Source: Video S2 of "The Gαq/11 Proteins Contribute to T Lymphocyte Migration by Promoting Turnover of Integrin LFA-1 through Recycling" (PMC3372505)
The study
The authors interfere with heterotrimeric G proteins in human T cells, using dominant negative constructs or siRNA, and test migration, adhesion and LFA-1 trafficking on surfaces coated with ICAM-1, the ligand of LFA-1.

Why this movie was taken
It shows live HSB2 cells (a human T lymphoblast line) on ICAM-1, 24 h after transfection with dominant negative Gαq and Gα11 cDNAs together. Video S1 is the matching vector control. About 50% of cells are transfected in such experiments, and no marker here identifies them. The image is a single greyscale transmitted-light panel with no fluorescent label; the exact contrast method and the lens used (20x or 63x) are not stated for this movie. Each frame represents 15 s of real time, 151 frames in all, so about 38 min if every frame counts. No clock or scale bar is visible in the frames shown.

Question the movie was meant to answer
How do T cells given these constructs move, change shape and contact the ICAM-1 surface over time?

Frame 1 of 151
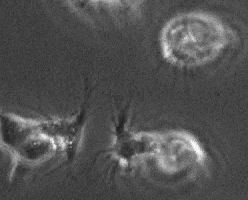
These T lymphoblasts crawl by coupling their actin cytoskeleton to ICAM-1 through the integrin LFA-1. In migrating T cells generally, actin polymerisation pushes the front forward, LFA-1 grips the surface beneath it, and myosin contraction pulls in the rear (the uropod). Speed depends on turnover: LFA-1 must bind, let go and be recycled to form new contacts. Dominant negative Gαq and Gα11 should interfere with signalling through the native proteins, so the movie asks whether cells given them still complete this cycle of protrusion, grip and release. Only about half are likely to be transfected, so no single cell can be assigned to either group.

The cells start in different states. One is compact and oval, with only faint fine processes at its margin, suggesting little spreading. Its neighbour is polarised: a bulky body narrows into a neck ending in a tuft of thin processes, either retraction fibres at a tethered rear or filopodia at an exploring front; one frame cannot say which. The third cell is drawn out into several angular extensions, including long thin ones, as if anchored at several points. A fourth is mostly out of view. Attachment is therefore probable, but its strength and the cells' movement remain untested.

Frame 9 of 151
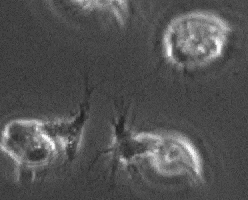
Over these two minutes the cells keep remodelling their edges but stay where they are, so cortical actin is active without producing net travel. The angular cell draws in its outer corner and rounds its body, mostly in the last 45 s or so, while its opposite arm and long thin process hold their position. A second short process beneath the body becomes clear and persists. This looks like actomyosin contraction pulling against contacts that do not let go, probably LFA-1 bound to ICAM-1, though no label shows the integrin.

The polarised cell also keeps its tuft in place as the far side of its body sharpens into a hooked tip. That favours the tuft being an anchor, although some of its fine processes shift and exploration is not excluded. The compact cell withdraws a small side protrusion and forms a new corner nearby, without spreading. Slow release could explain this lack of travel, but so could an ordinary pause, and the transfected cells remain unidentified.

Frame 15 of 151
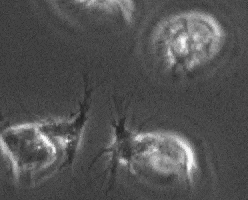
The anchored cells now shift their bodies around contacts that stay put, so contraction is moving cytoplasm without freeing the cells. Over these 90 s the polarised cell draws its far edge back toward the tuft, and its narrow neck shortens and fills as the body thickens beside it. The tuft and its longer side processes barely move, which strengthens the case for an anchor: probably actomyosin pulls the body in against adhesions that hold, plausibly LFA-1 on ICAM-1.

The angular cell reverses its rounding, with its outer side pulled into a straight, taut edge between corners while the opposite arm and long process persist. The compact cell is no longer quiet: its body gradually shifts and bulges toward the side nearest the other cells, while dark processes at its base become more distinct and roughly hold their place. That suggests a pivot over a small attachment, or early spreading, though some softening of its rim could be a height change. No cell has yet detached or crawled away.

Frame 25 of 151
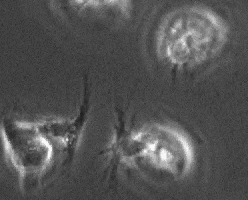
The cells keep pulling on lasting contacts, and contraction still changes their shape without carrying them away. Over these 150 s the polarised cell steadily draws in its hooked far tip and rounds into a smoother dome, while bright material gathers inside, perhaps organelles packed together as the body thickens, although a change in height could also brighten it. Its tuft stays put: the dark root narrows, but the fine processes around it keep about the same overall extent. The main anchor and most of its peripheral contacts therefore seem to hold under this pull.

The compact cell shifts slightly away from its neighbours, reversing its earlier lean, and straight processes at its base become longer and clearer. They could be retraction fibres drawn out between body and surface, or filopodia extending, since their tips also reach farther out. The angular cell becomes more triangular, lengthening its lower extension while its arm and long process persist. Whole-cell detachment does not occur.

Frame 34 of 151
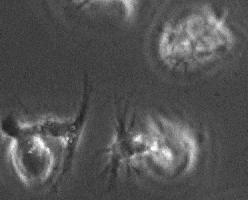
The cells now put out new membrane while their old contacts hold, so protrusion seems to be working even though none of them leaves. The compact cell changes most in behaviour: its smooth rim breaks into ruffles over the last 90 s or so, and a corner pushes out on the side away from its neighbours, bearing fine spikes in the last 45 s. Its straight basal processes shorten but do not vanish, so some contact at the base probably remains. This is probably actin-driven ruffling as the cell polarises.

The angular cell's outer side lets go of its taut line and curves inward, and the upper outer corner stays behind as a dark lobe joined to the arm. That looks more like part of the cell left out as the body contracts away than a newly spreading front. The body narrows to an oval with a pointed lower end as the thin processes there shorten, and the opposite arm and long process persist.

The polarised cell's dome develops folds and its far edge moves slightly outward, while fine processes still radiate from the fixed tuft.

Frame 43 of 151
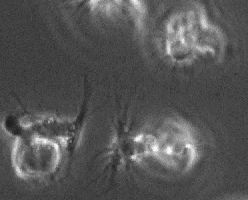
The cells keep protruding and withdrawing over contacts that hold, so their membrane is active without committing to a front. The compact cell does not consolidate the polarity I suggested: its spiked corner is drawn back, its flanks move inward, and its rim folds into lobes around a notch that opens at the base. This is probably actomyosin contraction with continued ruffling, though rounding upward would look similar.

The angular cell's inner side bows outward first, then its pointed lower extension blunts late, leaving a rounded, square-cornered body. The short process beneath it recedes, so some contacts do let go, while the arm and long process persist. The dark corner lobe rounds into a compact knob carrying a fine process.

The polarised cell's folds smooth and its far edge briefly points outward, while fine processes still fan from its fixed tuft. The fourth cell reaches farther into view; because the other anchors stay put, drift does not explain this, but spreading and crawling both could. The blurred edge of a fifth cell also appears faintly beyond the polarised cell.

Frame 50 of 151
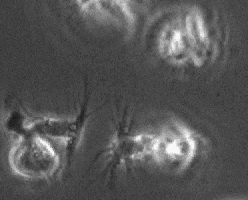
The cells keep contracting around fixed contacts, while the fourth cell shows the clearest displacement so far. Both sides of its visible part shift the same way, away from the compact cell, which argues against simple spreading. It could be crawling or swinging its body around an anchor out of view.

The angular cell's square body rounds and pinches in where it joins the arm, as expected if cortical tension gathers cytoplasm away from a few holding contacts. Its arm and long process persist. The knob becomes angular, and a faint outline appears beyond it late on, possibly a small new protrusion.

The polarised cell draws in its lower flank and leaves a longer, better-defined neck to the fixed tuft, reversing the earlier thickening there. Bright material concentrates in its body.

The compact cell's lobes reshape gradually into elongated ridges as its base loses definition and rings surround it. It is probably rounding upward, out of focus, on reduced contact, though detachment is not shown.

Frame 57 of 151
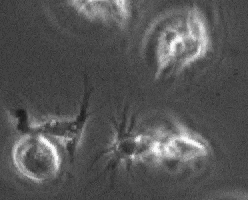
The cells push out new membrane again from bodies that stay tethered, so they can still protrude, and what is missing is travel. The polarised cell shows this best: a faint veil already lies beyond its rounded far edge, and within about a minute the body reshapes into a wedge pointing away from the fixed tuft. Its bright central mass disperses as the rim straightens into a ridge. Probably actin extends a thin front and cytoplasm follows, while the tuft acts as an unreleased rear.

The compact cell grows faint fine processes at its base, then a pointed projection that persists, so the rounding upward I proposed has not led to detachment.

The angular cell's body becomes a smooth ring, consistent with cortical tension. Its knob thins into a hooked stalk and a small pointed veil develops beyond it, while the arm and long process hold. The fourth cell shifts slightly farther away from the compact cell, mostly early, then nearly stops, so sustained crawling remains unproven.

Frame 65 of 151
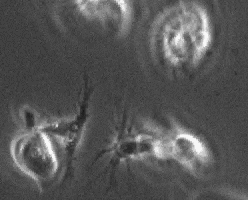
The cells keep trading one protrusion for another instead of building on it, so membrane turns over while the main contacts hold. The compact cell withdraws its pointed projection within about a minute, having kept it for less than two. Its base rounds off, leaving a dark patch and faint fine processes, perhaps residual contacts.

The polarised cell loses its wedge: the far end rounds into a dome behind a narrowing waist, and the dark neck to the fixed tuft lengthens. Cortical contraction probably squeezes cytoplasm outward, so the failed front may reflect a rear that does not release, or simply a pause.

The angular cell's ring is drawn into a teardrop, with a pointed tail appearing in the last 45 s or so. Its hooked stalk shortens, while the short process under its arm lengthens into a line with the persistent long one, so new extension occurs alongside old anchors. The fourth cell shifts slightly back toward the compact cell, favouring a swing around an anchor over sustained crawling.

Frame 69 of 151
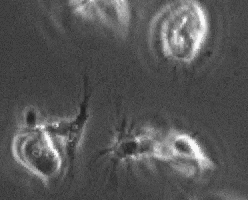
The cells reshape their cortex over contacts that still hold, and in this minute none gains ground. The compact cell changes most clearly: a thin rim bridges the gap at its base within about 30 s, then sharpens into a continuous, nearly straight edge, while its inner material gathers into a narrow ridge. Ruffles are probably folding together as cortical actin closes the margin, although a change in height could also bring that edge into view. Fine processes remain faintly visible beneath it, so residual attachment is still plausible.

The polarised cell turns its domed far end into a point and bulges a lobe from its flank, mostly in the last 30 s. Its dark neck shortens again, while the tuft and the fine processes around it stay as they were, so the reshaping happens beyond an anchor that shows no sign of giving way.

The angular cell broadens and partly takes in its new tail, while its arm and long process hold. The fourth cell's visible edge tapers and folds without clear travel.

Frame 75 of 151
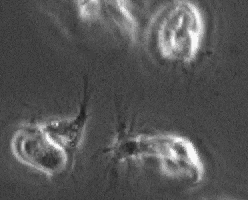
The cells give up smaller contacts while their main anchors hold, so release is possible here but local. The angular cell shows this best: its knob, a fixture for about ten minutes, shrinks steadily over these 90 s to almost nothing. The cell has probably resorbed it, by losing its grip or by retracting an unattached stalk. The body swells in beneath the arm as the lower process there fades, while the arm and its upper long process stay put.

The polarised cell pulls its pointed far end back into a downward hook and fills its ragged upper flank, mostly within the first 45 s, forming one smooth edge that runs back to the tuft. Cortical tension could draw such an edge taut against the unreleased anchor.

The compact cell's basal edge weakens again, so the closure I described was temporary; fine processes remain there. The fourth cell moves toward it and splits into two ridges, again favouring swinging over directed crawling.

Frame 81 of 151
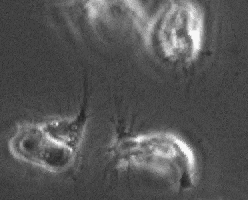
The polarised cell appears to be making a second foothold at its far end while its tuft still holds. The hooked tip gains a dark patch after about 45 s, which then widens into a small triangular pad; dark contrast here probably means thin membrane pressed close to the surface, perhaps a new LFA-1 contact, although a fold could look similar. Over the same 90 s the far edge bows into a taut arch and shifts slightly toward the tuft, and granular cytoplasm fills the neck. Cortical tension between two attachments would explain this, but adhesion at the pad is untested. One side process of the tuft shortens, so small contacts still turn over.

The angular cell gradually takes in its pointed tail, which is gone by the end, and its body slides further beneath the anchored arm, widening on both sides.

The fourth cell advances until its blurred edge meets the compact cell's; contact is possible, but they may only overlap at different heights. The compact cell keeps its basal processes as its inner ridges break up.

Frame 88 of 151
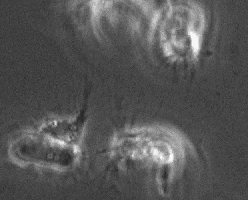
The polarised cell now seems to be lifting and rounding, and its two-footed stretch collapses. Its taut far arch loses its sharp edge, mostly within the first minute, and becomes a broad, diffuse dome while granular cytoplasm gathers beneath. The angular cell's granules stay sharp, so a focus change across the field is unlikely. The far pad slides inward and thins into a stalk, so the fixed second foothold I proposed is not supported; it was probably a weak contact dragged by cortical contraction, or a fold.

The tuft, the cell's most lasting anchor, also fades late, leaving faint processes and a short one toward the angular cell. Adhesions may be releasing, or the rising body may be obscuring them; the cell has not left.

The angular cell's body evens into an oblong as its two dark interior regions join, while its arm and long process hold. The compact cell keeps its basal spikes. The fourth cell's blurred edge rounds up beside it without clear travel.

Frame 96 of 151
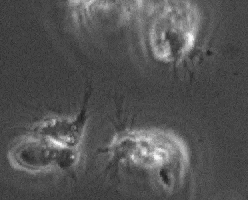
The cells keep their grip while reshaping locally, and the lifting I suggested for the polarised cell has not freed it. Its fine processes become distinct again beside the tuft, mostly in the last 30 s, so the earlier fading is better read as transient or obscured contact. Its diffuse dome draws in to a sharper rim and its stalk shortens to a dark patch inside a small lobe, consistent with continued cortical contraction.

The compact cell opens a dark gap among its ridges after about 45 s, and the gap widens down to its base. Ruffles may be parting as thinner cytoplasm settles nearer the surface, though a fold or height change could look similar. Fine, curved dark processes then reach out from its outer base, one toward a dark spot that has kept its place beside the cell. The spot may be a contact or membrane the cell left there as its edge drew back, or merely a mark on the surface. The longer basal spikes persist, so the cell seems to be adding small contacts.

The angular cell bulges a smooth, dark lobe at its inner lower corner, perhaps a pressure-driven bleb, yet its arm and long process hold. The fourth cell's rounded edge breaks into streaks without clear crawling.

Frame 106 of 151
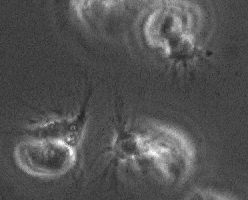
The cells now gather their grip into compact feet while their bodies swing or swell above. The polarised cell's dark far patch fades within about 75 s, so it was transient. Meanwhile the dark core beside the tuft, covered for a few minutes by granular cytoplasm, returns at its old place and rounds up, ringed by fine processes. Its far edge moves outward, away from this core. The cell base is probably pressed to the surface there, plausibly through LFA-1, and its return suggests that the contact had been hidden rather than lost; a hollow between folds could look similar.

The compact cell makes a clearer foot: the gaps between its new basal processes fill to a dark band with a row of short spikes, probably thin membrane spreading between them. Its upper body draws into a ringed, blurred ridge, suggesting a raised body on a small foot.

The angular cell's inner lobe merges with its body after about 75 s as its outer end draws in, consistent with a bleb being reincorporated under cortical tension. Its arm and long process still hold. The fifth cell's edge returns near the polarised cell, brighter than before; crawling and spreading both remain possible.

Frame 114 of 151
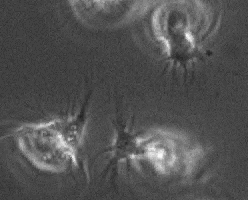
The cells pull tight between lasting footholds and send out new edges, but still do not crawl off. The angular cell shows this best: within about 60 s its oval body tilts up against the anchored arm and the gap between them closes. A straight ridge then forms along its inner side and sharpens into a point at the lower corner, as actomyosin tension between fixed contacts would produce. A process below that corner becomes distinct, and over the last minute a thin veil reaches outward from the opposite end, probably new actin-driven membrane. The arm and its long process hold, and short parallel processes become clearer beside the long one, so this foothold is also gaining contacts.

The compact cell's basal spikes lengthen and fan out while its ringed body narrows into a neck, which supports a raised body on a small foot.

The polarised cell's rounded core becomes star-shaped, with radiating processes, but stays dark in the same place, so the foothold changes outline without moving. Its far edge blurs, then points outward. The fourth and fifth cells' edges withdraw, so the fifth cell's entry was not sustained advance.

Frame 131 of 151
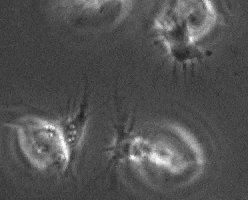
The cells keep redistributing cytoplasm over old footholds, and after another four minutes none has crawled away. The polarised cell's pointed far end rounds into a smooth arc, mostly in the second half, so that point did not become a lasting front. Its bright contents stretch toward the far side, while granular material fills the neck late and the dark core beside the tuft fades. Cortical tension probably rounds the body as cytoplasm flows back along the tether. Several tuft processes also dim, perhaps through peripheral release or changed height, but the anchor remains.

The angular cell reopens the gap along its arm in the last 45 s or so: its body draws away under a smooth inner edge, leaving granules in the still-fixed arm. Fine processes at its lower corner come and go, and its outer veil shrinks to a short point.

The compact cell gains small spikes along one flank while its basal spikes shorten and thin out. Its dark foot stays put beneath a reshaped body, so contacts turn over without losing the main grip.

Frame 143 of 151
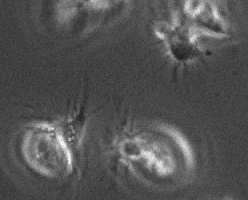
The cells draw in toward old footholds, and three more minutes of pulling still free none of them. The polarised cell's far edge retreats steadily toward the tuft while its contents bunch up behind it. In the neck, the granular patch clears within about 90 s into a dark, bright-rimmed hollow that persists. It lies close to where the dark core sat earlier, so it could be the same thin region pressed to the surface, though a vacuole or a fold remains possible. The tuft's dark root lightens in the last 45 s or so while the fine processes around it stay, so the anchor is less distinct but has not visibly let go.

The angular cell withdraws its outer point, mostly in the first 90 s, and its body rounds, as expected from cortical tension. The arm keeps its granules and long process.

The compact cell pushes out a pointed extension on its outer flank by about 90 s, then holds it, with a taut edge running back to the foot. Its foot becomes denser and stays fixed, so new protrusion still brings no travel. The fourth cell's visible part reaches slightly farther into view, without proving crawling.

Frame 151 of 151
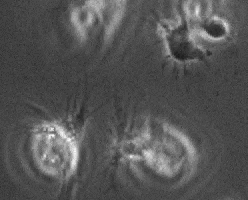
The cells end the movie as they began, active at their edges but held by old footholds. Over these two minutes the angular cell draws its outer side inward and swings its narrowing body against the anchored arm, closing the gap again. The arm's granules and fine processes stay put, so actomyosin probably hauls the body toward contacts that do not release.

The compact cell's pointed extension rounds within about 45 s into a dark, bright-rimmed lobe, so that protrusion did not hold its shape. Its dark foot broadens up into the neck, perhaps as more membrane settles onto ICAM-1.

The polarised cell raises a thin process from its upper flank in the last minute or so, while its hollow shrinks and its contents spread out. The fourth cell reshapes into two prongs reaching farther into view.

Protrusion and contraction thus work without whole-cell travel, whereas vector-control cells (Video S1) crawl across a field of this kind within minutes. Impaired LFA-1 release or recycling would fit, but a few unmarked cells with no view of LFA-1 cannot show that step.

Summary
A crawling T cell pushes its front out with actin, grips ICAM-1 through LFA-1 and must then release its rear. Over about 38 min these cells protrude and contract repeatedly, but no fully visible cell travels away: each body's centre strays at most about a quarter of its own length. The polarised cell swings, domes and stretches around a tuft that keeps its place. Its brief wedge-shaped front (about 14 min) collapses within two minutes. The angular cell pulls its body against a fixed arm, resorbs an outer knob by about 18.5 min, and ends rounded up against the arm; the arm's long process dims after about 20 min but stays, and short parallel processes join it from about 27 min. The compact cell goes from an oval with ruffles and transient corners to a body on a dark, spiked foot, which forms at about 24–26 min and broadens by the end. Small contacts therefore turn over while main footholds last, although the tuft's root becomes indistinct near the end. Actomyosin tension probably drives the shape changes; LFA-1 and actin were not labelled.

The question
The movie answers much of it: these cells reshape constantly without net crawling. The tuft and arm keep their positions throughout while bodies change around them, and contacts are narrow tufts, processes or feet rather than advancing lamellae. The vector control (Video S1) looks very different. Its cells enter, cross and leave the field, many trailing a knob-like uropod that moves along with them; one goes about two of its own lengths in 17.5 min. Over 10 min, cell-covered area overlaps itself by about 68% here but only 27% in the control. One control cell also keeps its rear in place for about 15 min, so anchoring is not unique to this condition. The comparison fits the constructs impairing migration, plausibly at rear release. Blocking LFA-1 adhesion turnover with a calpain inhibitor likewise leaves T-cell rears attached and costs them the uropod, though those cells elongate (PMC2994845). Transfected cells are unmarked, there is one field per condition, and neither magnification nor LFA-1 is known, so the step that fails is not shown.

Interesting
1. Footholds outlast protrusions. The tuft and arm persist for more than half an hour, while fronts and corners often last a minute or two. Protrusion and rear release may be separately controlled. I am confident of the difference in lifetime, not its cause. Test: image labelled LFA-1 and actin in marked transfected cells, then add an LFA-1-blocking antibody and see whether the anchors free.

2. Footholds can be hidden and can grow. The polarised cell's dark core disappears under granular cytoplasm at about 20–24 min and returns at the same place, and the compact cell fills the space between basal processes to make its foot (frames 96–106). Contacts may persist or build up because they are not recycled. Moderately sure, since height also alters contrast. Test: interference reflection or TIRF microscopy over several hours.

3. Dark, rounded lobes appear on all three cells: the angular cell's knob (frames 34–74), the polarised cell's far stalk (about 79–99) and the compact cell's flank (151). They could be blebs, folded lamellae, vacuoles or, for the knob, a uropod-like remnant, since control uropods also carry knobs. Low confidence. Test: a membrane dye with fluid-phase dextran and a uropod marker, plus myosin inhibition, which should reduce blebs.

